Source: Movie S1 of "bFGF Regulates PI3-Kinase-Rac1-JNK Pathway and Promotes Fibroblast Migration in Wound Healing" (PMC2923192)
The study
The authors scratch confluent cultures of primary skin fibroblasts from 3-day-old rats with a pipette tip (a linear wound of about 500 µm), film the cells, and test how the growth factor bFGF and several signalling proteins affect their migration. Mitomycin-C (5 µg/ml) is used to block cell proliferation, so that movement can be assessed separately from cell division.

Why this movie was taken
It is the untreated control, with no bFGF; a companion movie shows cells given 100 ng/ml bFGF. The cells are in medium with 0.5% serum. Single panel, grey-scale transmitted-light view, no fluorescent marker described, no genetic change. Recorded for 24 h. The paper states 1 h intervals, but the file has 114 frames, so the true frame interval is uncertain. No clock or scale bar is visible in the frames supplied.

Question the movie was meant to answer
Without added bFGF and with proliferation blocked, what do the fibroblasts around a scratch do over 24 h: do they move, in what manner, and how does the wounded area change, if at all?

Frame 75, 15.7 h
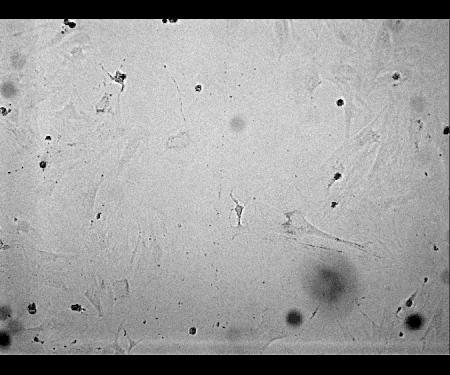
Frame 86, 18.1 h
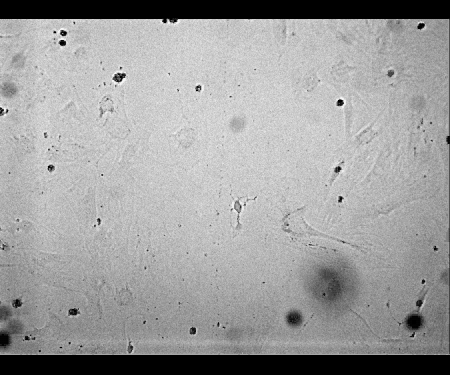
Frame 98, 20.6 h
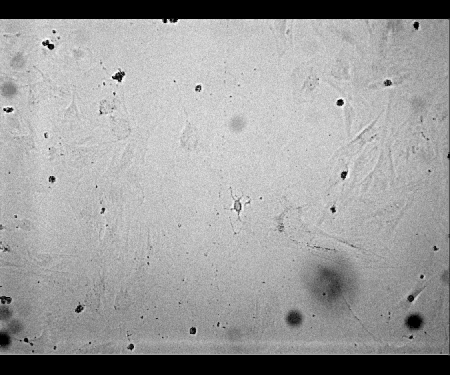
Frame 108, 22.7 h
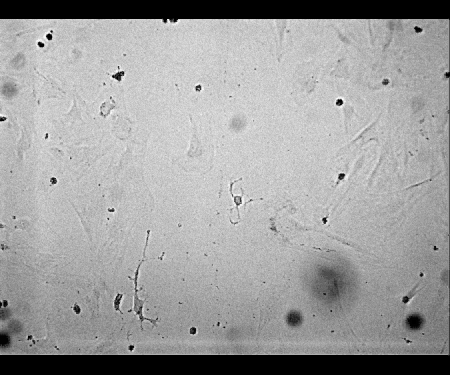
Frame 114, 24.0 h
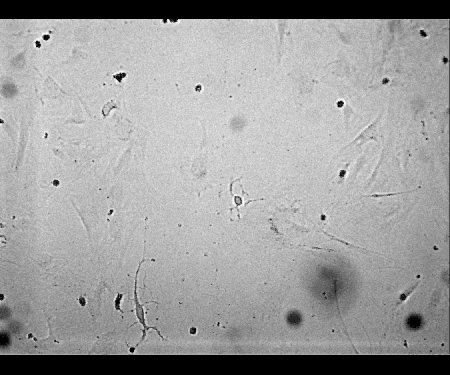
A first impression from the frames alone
A collapsing fibroblast shows that a cell too flat to see had covered ground that looked bare. Seen: at 20.6 h this area shows almost nothing. At 21.2 h a faint granular sheet appears, and by 21.9 h there is a dense body with long branched, beaded arms reaching into ground that looked empty. Knowledge: unstained, thinly spread cells give little transmitted-light contrast, and retracting cells leave arms on held adhesions. Inference: the arms partly trace the footprint of a very flat fibroblast. If so, the gap holds more cell area than texture shows, and the untreated control may look emptier than it is. bFGF could change cell thickness as well as migration, which would bias comparison of the two movies.

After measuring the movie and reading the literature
A nearly invisible flat cell shrinks into view
At the edge of the scratch, a skin cell spread too thinly to see easily drew itself in within about half an hour and left dark branched arms, at least partly over ground where faint cell structure was already present.

What cannot be tested comes first. There is no membrane label, so a thin cell can only be inferred, and the right-hand arm failed the test for structure just before collapse. The cause of the collapse is unknown.

An unstained fibroblast can spread so thinly that it barely changes the light passing through. If it draws in, the same material becomes dark. The reader proposed that one such event exposes ground that had only looked empty. The event is real: single frames look almost bare to frame 99; a granular body appears at 100, a second granular sheet at 101, and by 103-104 the second is a dense spindle with branched arms. Two neighbours condense; the branched one is the flatter. Debris contrast stays steady, so this is not focus.

Was a cell there beforehand? Averages show parallel streaks and a dark patch. Structure persisting between frames under the left arm exceeds all 300 copies of the mask placed on open gap, with either of two kinds of background. Under the right arm it does not (4-13% of copies as high), although it did in frames 68-76. The footprint reading therefore holds for part of the arms only.

Growth instead of retraction is not excluded. No arm is visible in the upper zone at 101-102, and the left tip shifts sideways at 104. Against full outgrowth, an unjoined filament lies at the right arm's place at 102, and arm length peaks at 103-104 and then falls. The same film shows an undoubted retraction fibre.

Similar collapses were picked by eye twice more in this film and once in the bFGF film. Prior structure was found in 3 of the 4 events, not in the mid-gap one, and neighbours could supply it in two.

The wider claim is weak. Single-frame texture missed 13-18% of persistent area late in the control and 2-4% with bFGF, but it overcalled coverage in total in most windows, and noise differs between the films. With one film each, no bFGF bias is shown. The paper measured distances of selected cells, not empty area.

Figures 1, 2, 4, 5 and 6 and the passages read do not report this. Retraction fibres over a former footprint, invisible edges of thin cells and low-contrast fibroblasts in scratch assays are known. The observation is sound, and ordinary.

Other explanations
1. Arms grew outward onto bare ground. For: none seen at 101-102, full at 103; right arm not detected beforehand; tips are mobile. Against: at 102 the body is not compact, a filament already lies at the right arm's place, and length falls after 104. As the whole explanation about 0.2; retraction with some regrowth is quite possible.
2. A neighbouring cell, not the collapsing one, supplied the prior structure. For: the left margin is crowded, and texture cannot assign ownership. Against: the streaks under the left arm disappear at 101-102, just as the cell condenses. About 0.15, not exclusive of 1.
3. A cell settled or crawled in. Against: condensation in place, no approaching cell. About 0.03.
4. Focus change or splice. Against: debris contrast steady, no repeated frames, no jump. For: a small global sharpness rise from frame 103. About 0.02.
5. Cause (compatible with the best explanation, untested): early death from mitomycin-C and low serum. For: two neighbours condense one frame apart; one S2 cell breaks into refractile fragments, frames 89-102. Against: the branched cell keeps a smooth body to frame 114. Low RhoA activity is another candidate, from resemblance only (Fig. 4I).

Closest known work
Nearest: PMC10165398 (opened, passages): rounding HeLa cells, mitotic and interphase, leave retraction fibres over the former footprint; tips stay in mitosis and slip in detaching cells. Same process; differs in cell type, trigger and labelled imaging.
PMC3866173 (opened, passages): large thin human astrocytes have locally invisible boundaries and low contrast "due to cell thinness". Same optical point; no collapse.
PMC7991799 (opened, passages): scratch assays; 3T3 and human primary skin fibroblasts named as low-contrast lines needing their own threshold. Same assay problem; no collapse described.
PMC7463699 (opened, passages): phase imaging of Rat2 fibroblasts "offers superior visualization even of low-contrast cells". The remedy.
PMC2923192 (opened): dendritic cells after RhoA siRNA.
PMC6994697, PMC9047449: search results only, not opened.
Left as new: only the use of a chance collapse as a check on hidden area in an unstained scratch film; the biology and the optics are known.

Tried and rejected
- First S2 coverage comparison: threshold set by unstable opening frames; redone, still uncalibrated.
- Lag-1 correlation under one whole mask was weak in some windows (50-58, 91-95); replaced by split masks and all frame pairs.
- Whole-movie median background can carry ghosts of later cells. With it, all 4 events passed (mid-gap at 3.7%); with a background from earlier frames only, the mid-gap event failed (24%), so 3 of 4 is reported.
- Persistence in frames 1-10 is not used as evidence, for the same reason.
- Arms arising from the cell with the visible nuclear outline: rejected; that cell becomes the separate body at (118,300).
- Searches for fibroblast arborisation returned mostly neuronal papers, so absence is weak evidence.

